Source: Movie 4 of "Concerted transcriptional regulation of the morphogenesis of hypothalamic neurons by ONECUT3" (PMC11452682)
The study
The authors ask what ONECUT3 does in developing neurons, using mouse tissue, C. elegans and cultured cells. In culture they overexpress it in Neuro-2a mouse neuroblastoma cells, which do not make the protein themselves, and test signalling through TRIO, a guanine-nucleotide exchange factor acting on Rho GTPases.

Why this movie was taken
It is one of four live-cell IncuCyte movies comparing control and Onecut3-transfected cells, with or without ITX3, an inhibitor of the TRIO N-terminal RhoGEF domain (50 µM in the paper). The caption gives no condition; from the movie order this is most likely CMV-Onecut3 plus ITX3, but that is inferred. Single panel, greyscale transmitted light, 20× objective, no fluorescent marker, so transfected and untransfected cells cannot be told apart by colour. The printed clock runs from 0 to 4 d 20 h, about 1 h per frame; how its zero relates to transfection or drug addition is not stated. No scale bar is visible.

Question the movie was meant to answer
How do the shape, processes, movement and number of these cells change over nearly five days in this condition?

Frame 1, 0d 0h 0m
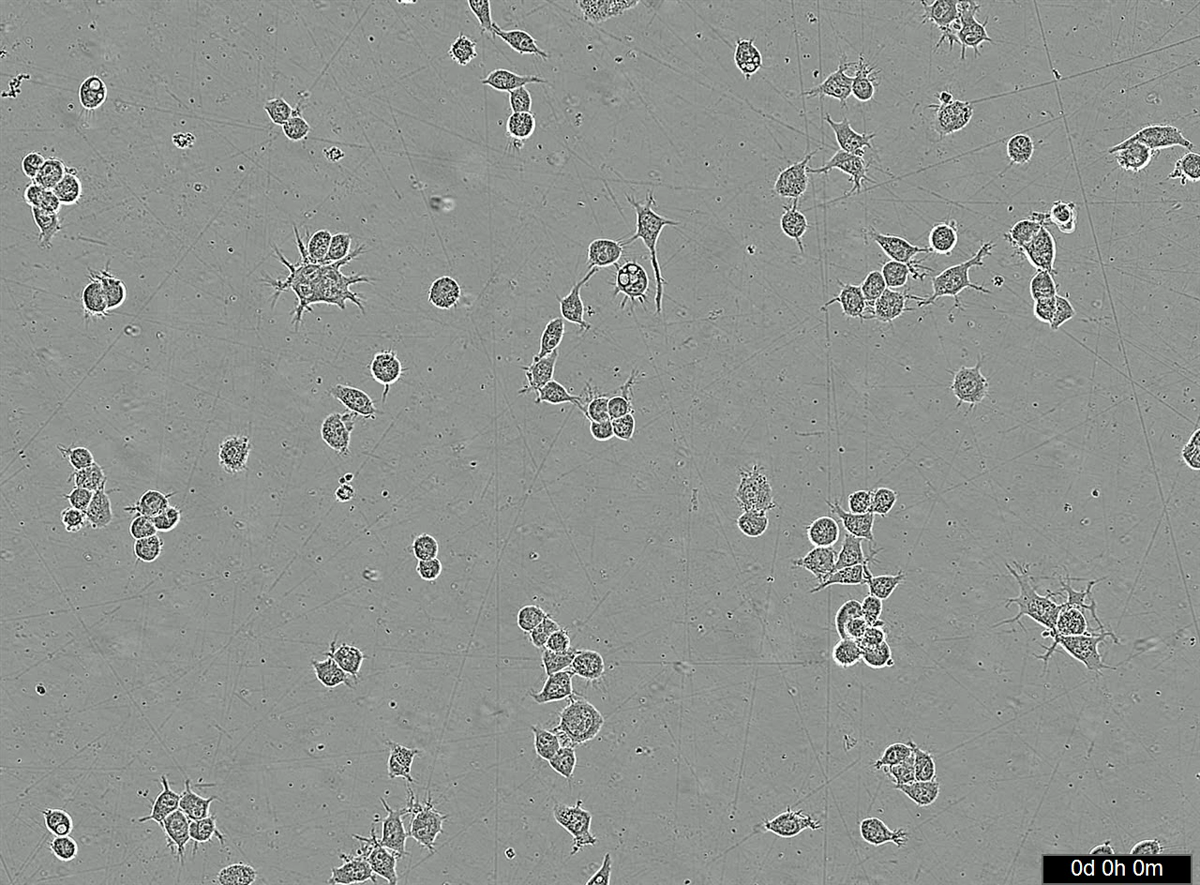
Neuro-2a cells are dividing neuroblastoma cells that can also extend neurites, so their shape reflects a balance between adhesion, actin-driven protrusion, microtubule extension and contraction. Rho GTPases set much of that balance: in other work, TRIO's N-terminal GEF domain activates Rac1 and RhoG, which promote protrusion and neurite outgrowth, and ITX3 blocks that step. If this is the Onecut3 plus ITX3 condition, as the movie order suggests, it asks what shape, movement and growth remain when ONECUT3 is present but this arm of TRIO signalling is inhibited.

At clock zero the cells are attached but sparse, with ample free substrate. Many sit in pairs, chains and small clusters, which could come from recent divisions or from cells adhering after plating. Shapes are already mixed: some cells are round, many bear short spikes that may be filopodia or retraction fibres, and a few are spindle-shaped or branched. One cell in the upper centre has a process several cell bodies long, so some polarised outgrowth exists at the start. A few cells hold large clear vacuoles, possibly from stress or transfection. Without a marker, none of these differences can be assigned to ONECUT3, and one frame cannot show whether processes are growing or retracting.

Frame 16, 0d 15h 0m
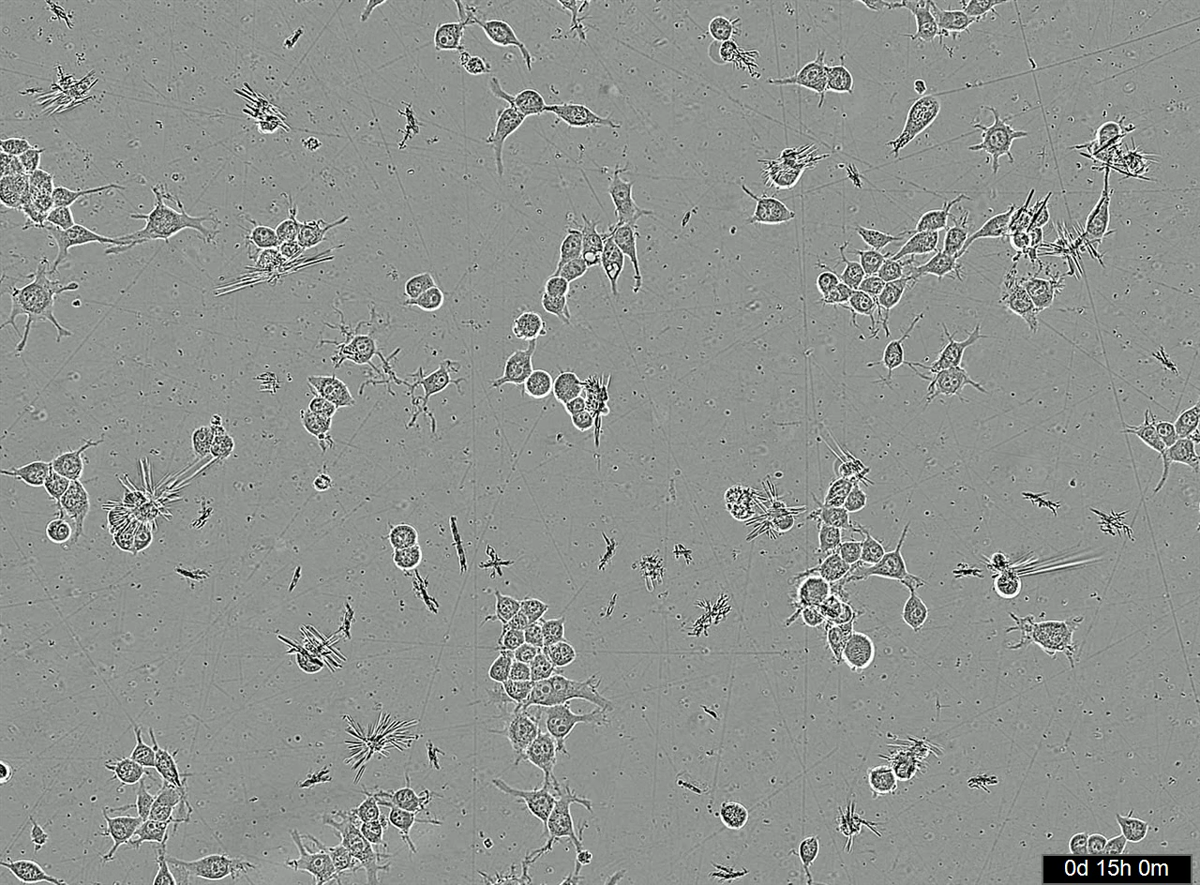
The cells are still spreading, moving and dividing while what is probably undissolved compound crystallises around them. A rigid, straight needle appears by 1 h beside a cluster on the left and thickens into a spray over the next hours, and needles also form on bare substrate, so they are not neurites. Similar needles form in one of the three companion cultures (Movie 2) and not in the other two (Movies 1 and 3), which fits ITX3 precipitating in the two drug-treated cultures and argues against medium salts. The dissolved dose is therefore uncertain.

Process outgrowth persists: a rounded pair at upper left flattens by 5 h into two multipolar cells that later separate, and a nearby group grows thin, branched processes by 8 h. Division does not erase polarity: the cell with the long process in the upper centre rounds at 5 h while that process thins and shortens, and by 6 h two cells sit there, one carrying a process in the same place. The vacuolated cell beside it has also become two by 3 h, so vacuoles need not mean dying. A solitary cell left of centre becomes a pair between 8 and 10 h, consistent with division. Several needle-bearing cells remain round and clustered, perhaps from mechanical stress or local toxicity, so poor spreading there cannot simply be read as TRIO inhibition.

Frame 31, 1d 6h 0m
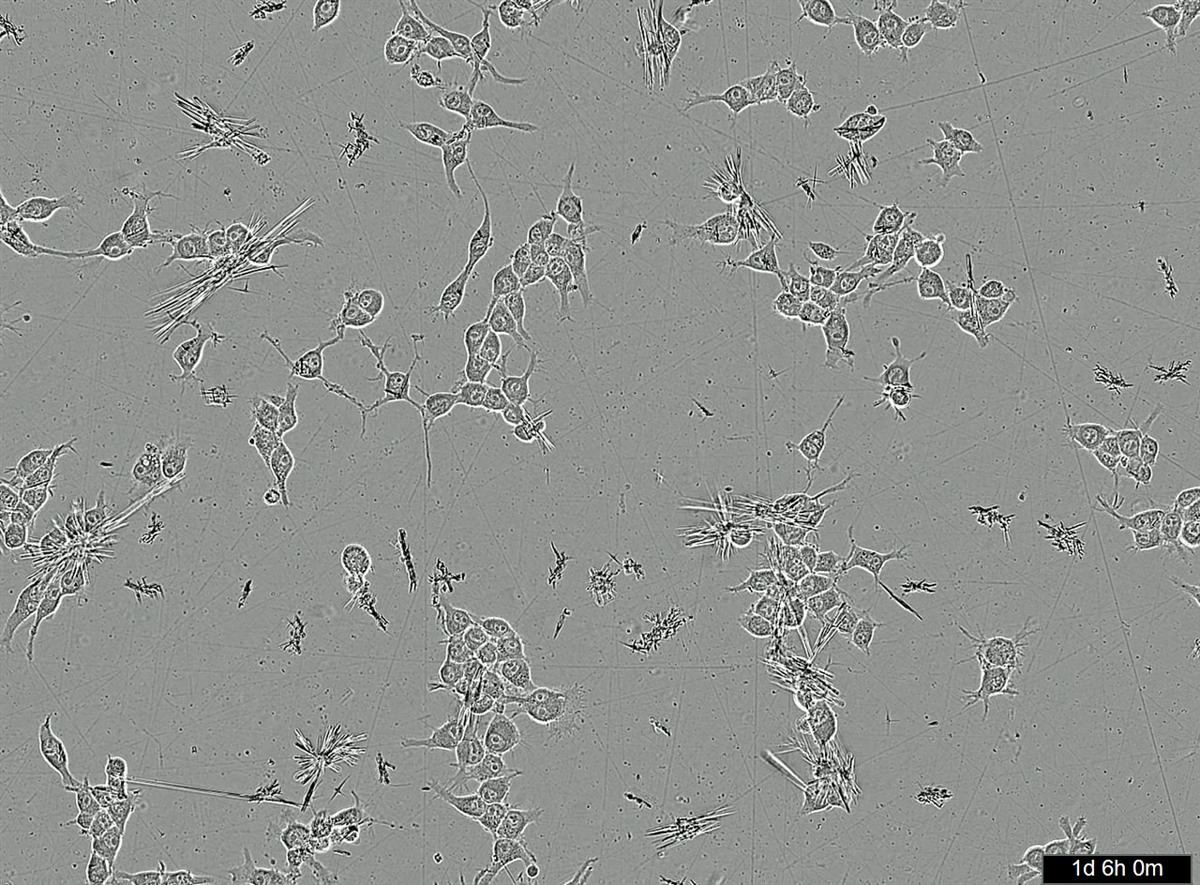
The cells are still dividing and extending processes while gathering into chains and clusters. Left of the central group, two branched cells touch tips by about 18 h. By 22 to 23 h they connect to the lengthening central chain, and a process is already growing down from that junction at day 1, 0 h; it branches briefly and then lengthens into a single long process by 6 h. Such contacts probably stabilise processes, although crowding or cell adhesion alone could assemble the chain. If the condition is right, N-terminal TRIO activity is not strictly needed for outgrowth, or is incompletely blocked.

A solitary multipolar cell on the right rounds at 18 h and is a respread pair by 20 h that stays together, consistent with mitosis.

Out-of-focus needles appear at 22 h. Between 22 and 23 h the needle bundle at the tip of the central chain goes and one lands on the lower central cluster, so crystals settle or drift rather than only growing in place. Cells beside the left spray now elongate, which weakens my earlier link between needles and rounding. Two isolated needle-bearing round cells disappear by 20 h, probably detaching; death is not shown.

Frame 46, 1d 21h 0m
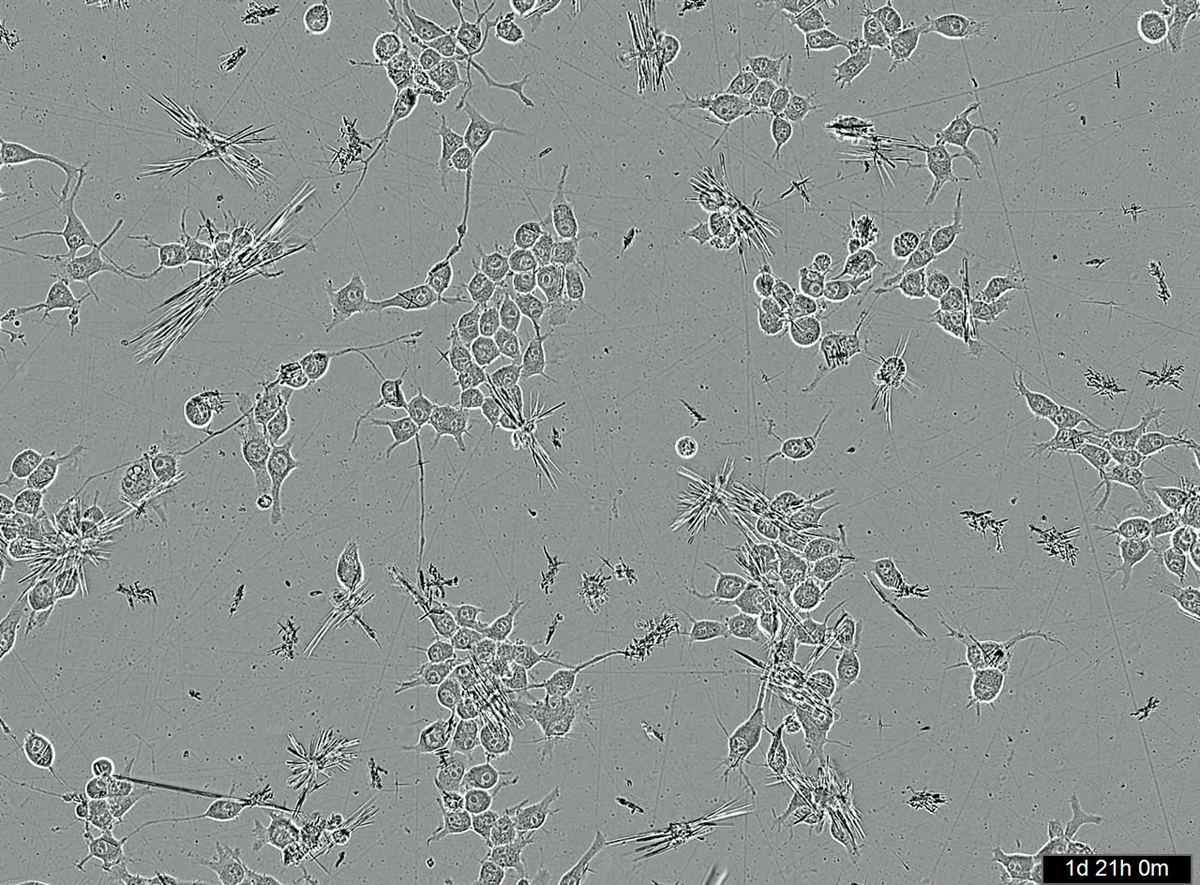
The cells are still polarising strongly, and some now send long processes across open substrate. The process below the central chain reaches the crystals at the top of the lower cluster by day 1, 11 h and stays there for the next 10 h, even though a cell at its upper end rounds at 12 h and is two round cells at 13 h, consistent with division. Between 8 and 11 h, a cell in the lower cluster extends a comparable process to a crystal clump. A thin segment runs on beyond the clump at 12 to 13 h and has withdrawn by 14 h, whereas the part ending at the crystals remains; by 21 h a cell body has advanced along it, as if pulled toward an anchored tip. Crystals may therefore offer adhesion or traction. If ITX3 is present and active, Rac1/RhoG activation by other GEFs could support this outgrowth.

Contacts remain changeable: the tip-to-tip link I thought might stabilise processes is gone by 14 h, so contact alone is not enough.

The central chain thickens into a compact group, probably through division and adhesion. Meanwhile, several cells in the upper-right cluster round up, and a small granular round cell leaves the lower-right crystal spray after 16 h. Mitosis, stress or early death could explain the rounding.

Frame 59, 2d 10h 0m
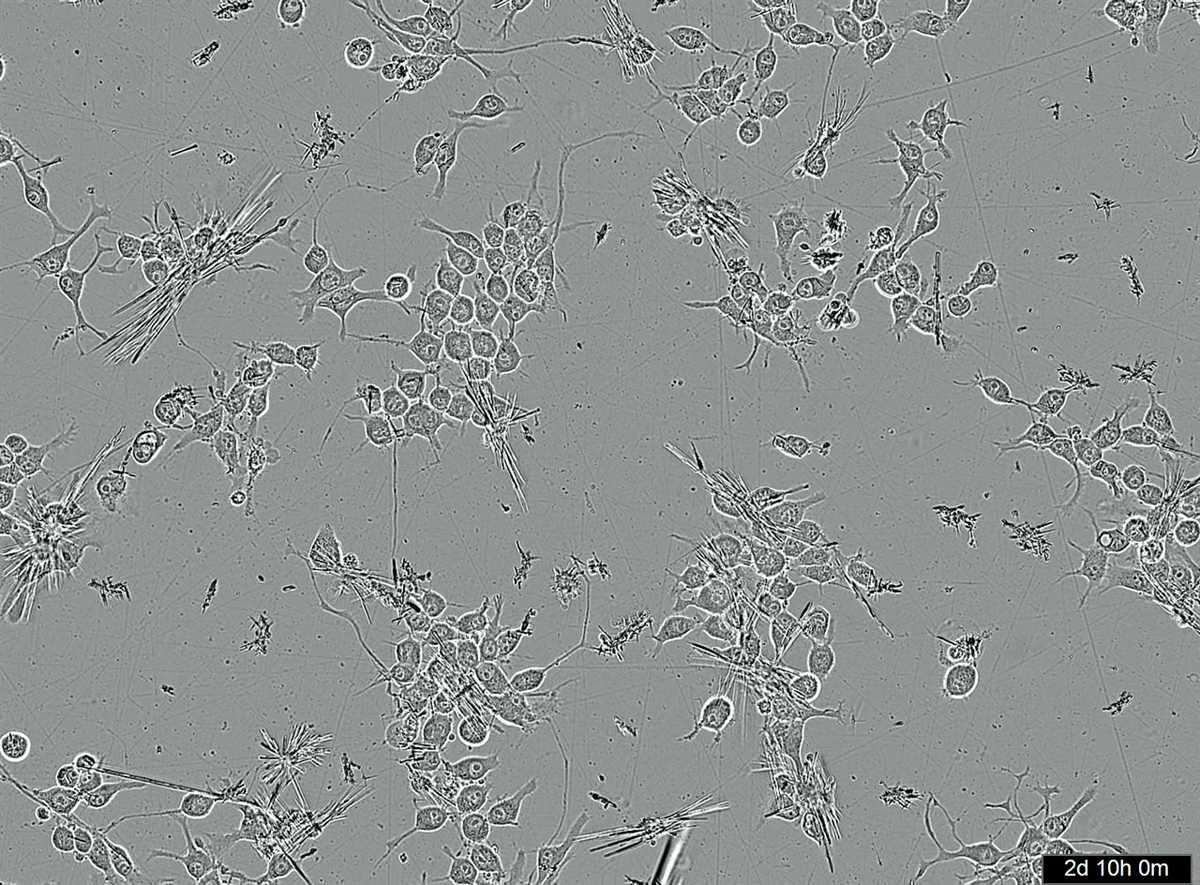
The cells keep remodelling processes quickly, and several send out new long ones. A cell near the bottom spray has a thin process rising from it by day 2, 3 h; it lengthens to a broadened tip at 6 h, probably a growth cone, draws back at 7 to 8 h, and meets a flattened cell of the lower central cluster at 9 to 10 h. Another emerges from the top of the central group by 8 h and has extended and curved across open substrate by 10 h. Outgrowth therefore continues in this condition, though free ITX3 remains unknown.

Stability differs among processes: the link between the central group and the cell above is gone by day 1, 23 h, whereas the one joining the central and lower clusters persists throughout. The process reaching the crystal clump gains a branch by 10 h, but its cell body does not keep advancing, weakening my anchored-pulling idea.

Several rounded upper-right cells respread, so death does not explain them all. A spindle-shaped cell in the lower-right cluster retracts and rounds by 4 h; division is not clear. To its right, a branched cell retracts and becomes vacuolated, and a cell at the foot of the left-hand chain blebs from about 4 h and bears a pale bubble by 6 to 8 h, suggesting injury or early death.

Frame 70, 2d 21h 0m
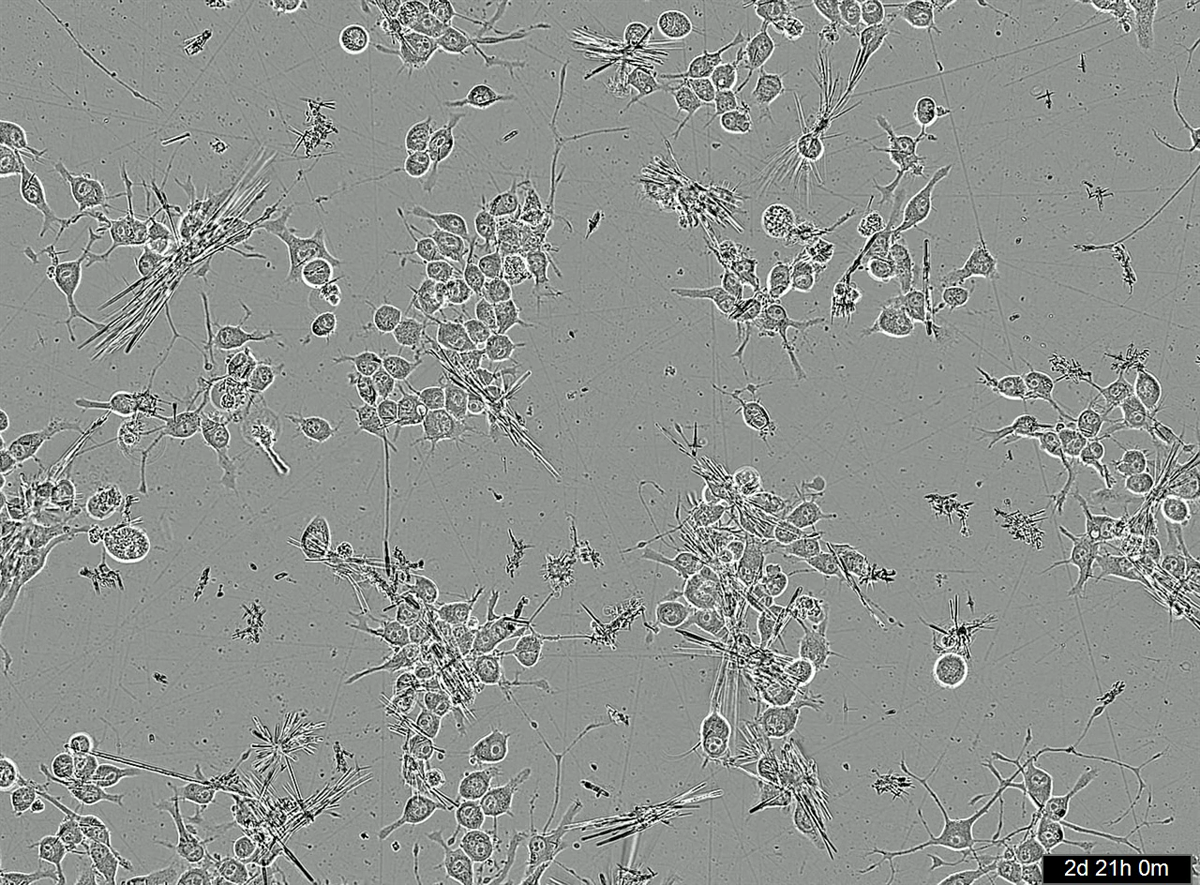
The cells extend processes far and fast but keep few of them. The lower-cluster cell whose process meets a crystal clump sends a new segment beyond it between day 2, 10 and 14 h, tipped by a branched, probable growth cone. The segment remains at 16 h and is gone by 17 h, while the part held at the clump stays. Rapid withdrawal suggests weak distal adhesion or contraction, perhaps RhoA-driven. This revives crystals as anchors, though not as traction for the body.

Another lower-cluster process reaches the left-hand cells by about 14 to 15 h, and its cell body then slides out of the cluster along it, a stretched spindle at 19 h. By 20 h body and process are both gone from there, and a bright round pair lies at the far end; the cell may have contracted to its distal anchor, or detached while other cells drifted in. The central-to-lower link persists, and lower-right cells elaborate long branched arbors. Outgrowth thus continues, whatever the active drug level.

Proliferation also continues: a bright round cell at the base of the central group becomes a pair between 16 and 17 h, consistent with division. Meanwhile, a vacuolated cell on the left is a clear balloon by 14 h, swells further and can no longer be identified by 19 h, possibly by lysis, and other large granular round cells suggest stress.

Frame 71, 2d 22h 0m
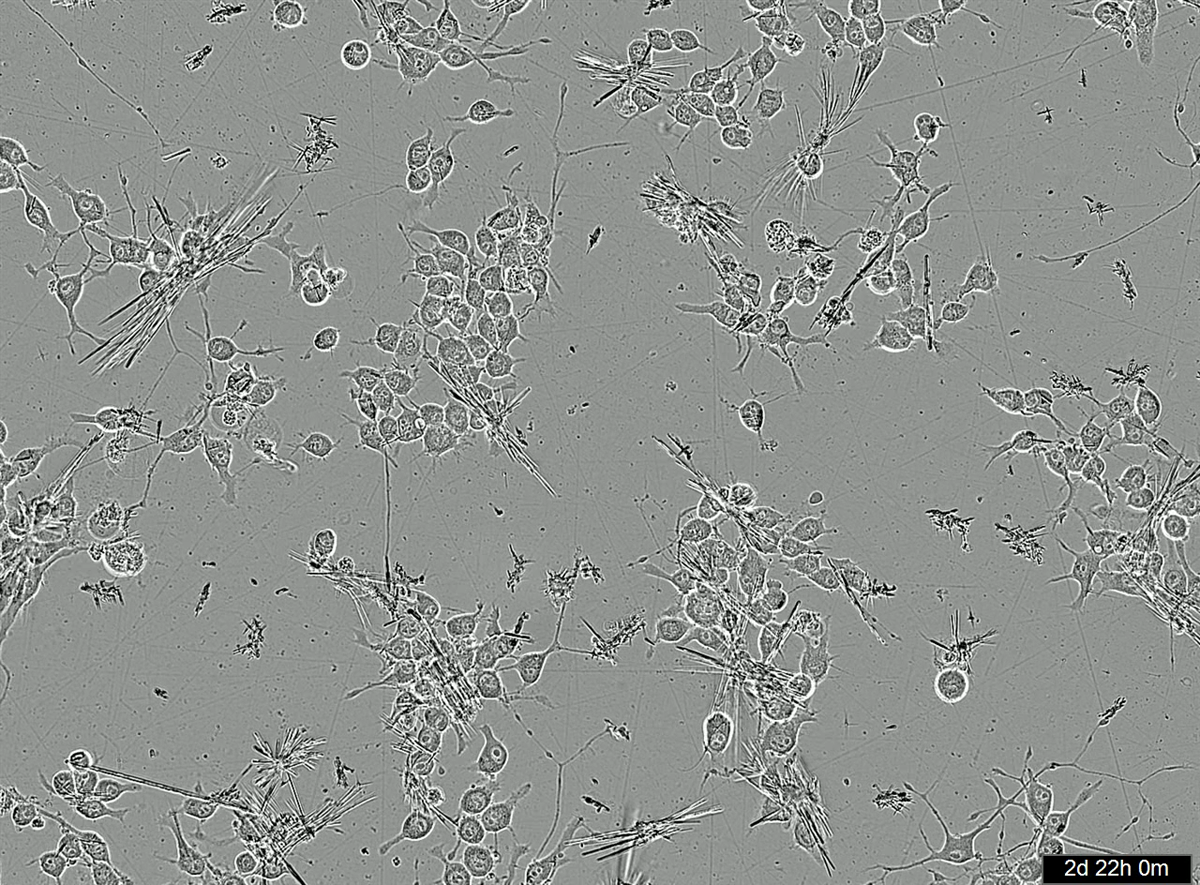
Some of the stressed cells now appear to be dying by swelling and membrane failure. Left of the central group, a large granular round cell loses its bright rim, and a pale, empty balloon surrounds its clumped contents; a second cell below the branched group does the same. Similar balloons enlarge around neighbouring remnants. This strengthens my earlier reading of lysis: the pattern fits osmotic swelling in primary necrosis or late apoptosis, although the trigger (crystals, drug, transfection or culture age) is unknown.

Neighbouring cells keep growing. A branched cell's downward process lengthens to reach the debris beside a ballooning cell, and the long process at far upper right extends past its crystal, so that crystal is not a fixed stopping point. The meeting between the lower cluster and the branched process rising from below, already in place during the previous hours, is kept. Near the top crystal spray, a round cell is replaced by a close pair, consistent with division. Loss and proliferation therefore overlap, so cell number alone would hide turnover.

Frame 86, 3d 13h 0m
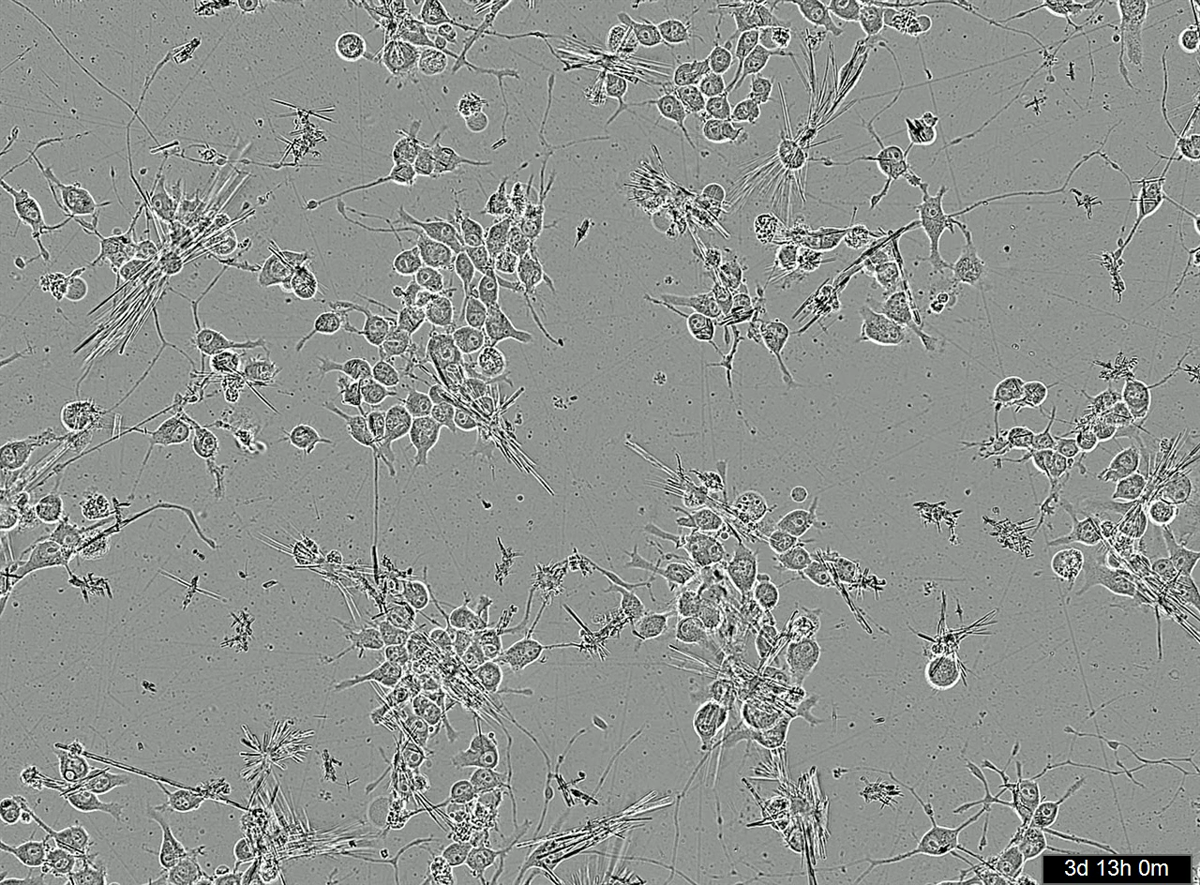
The cells keep migrating and rebuilding long processes while attrition continues. The isolated cell below the upper-right group elongates, moves toward that group with a long process trailing behind it, and has joined it by day 3, 6 h, so directed movement persists and clusters can grow by recruitment as well as division. A thin process leaves the same group by 10 h and has largely withdrawn by 13 h.

The lower-cluster process arches over its crystal clump by 6 h, then bridges toward the neighbouring right-hand cluster by 8 h; cells there move out and meet it. This supports crystals as footholds along a route rather than endpoints. If ITX3 is active, other GEFs could be supplying the Rac1 activity needed for protrusion.

Loss is scattered: the left-hand balloon has collapsed to debris, and a spindle-shaped cell above the central group, intact at 6 h, is a shrunken, blebbed body by 7 h and granular and two-lobed by 10 h. Abrupt shrinkage with blebbing looks more like apoptosis than a division, though no marker reports it.

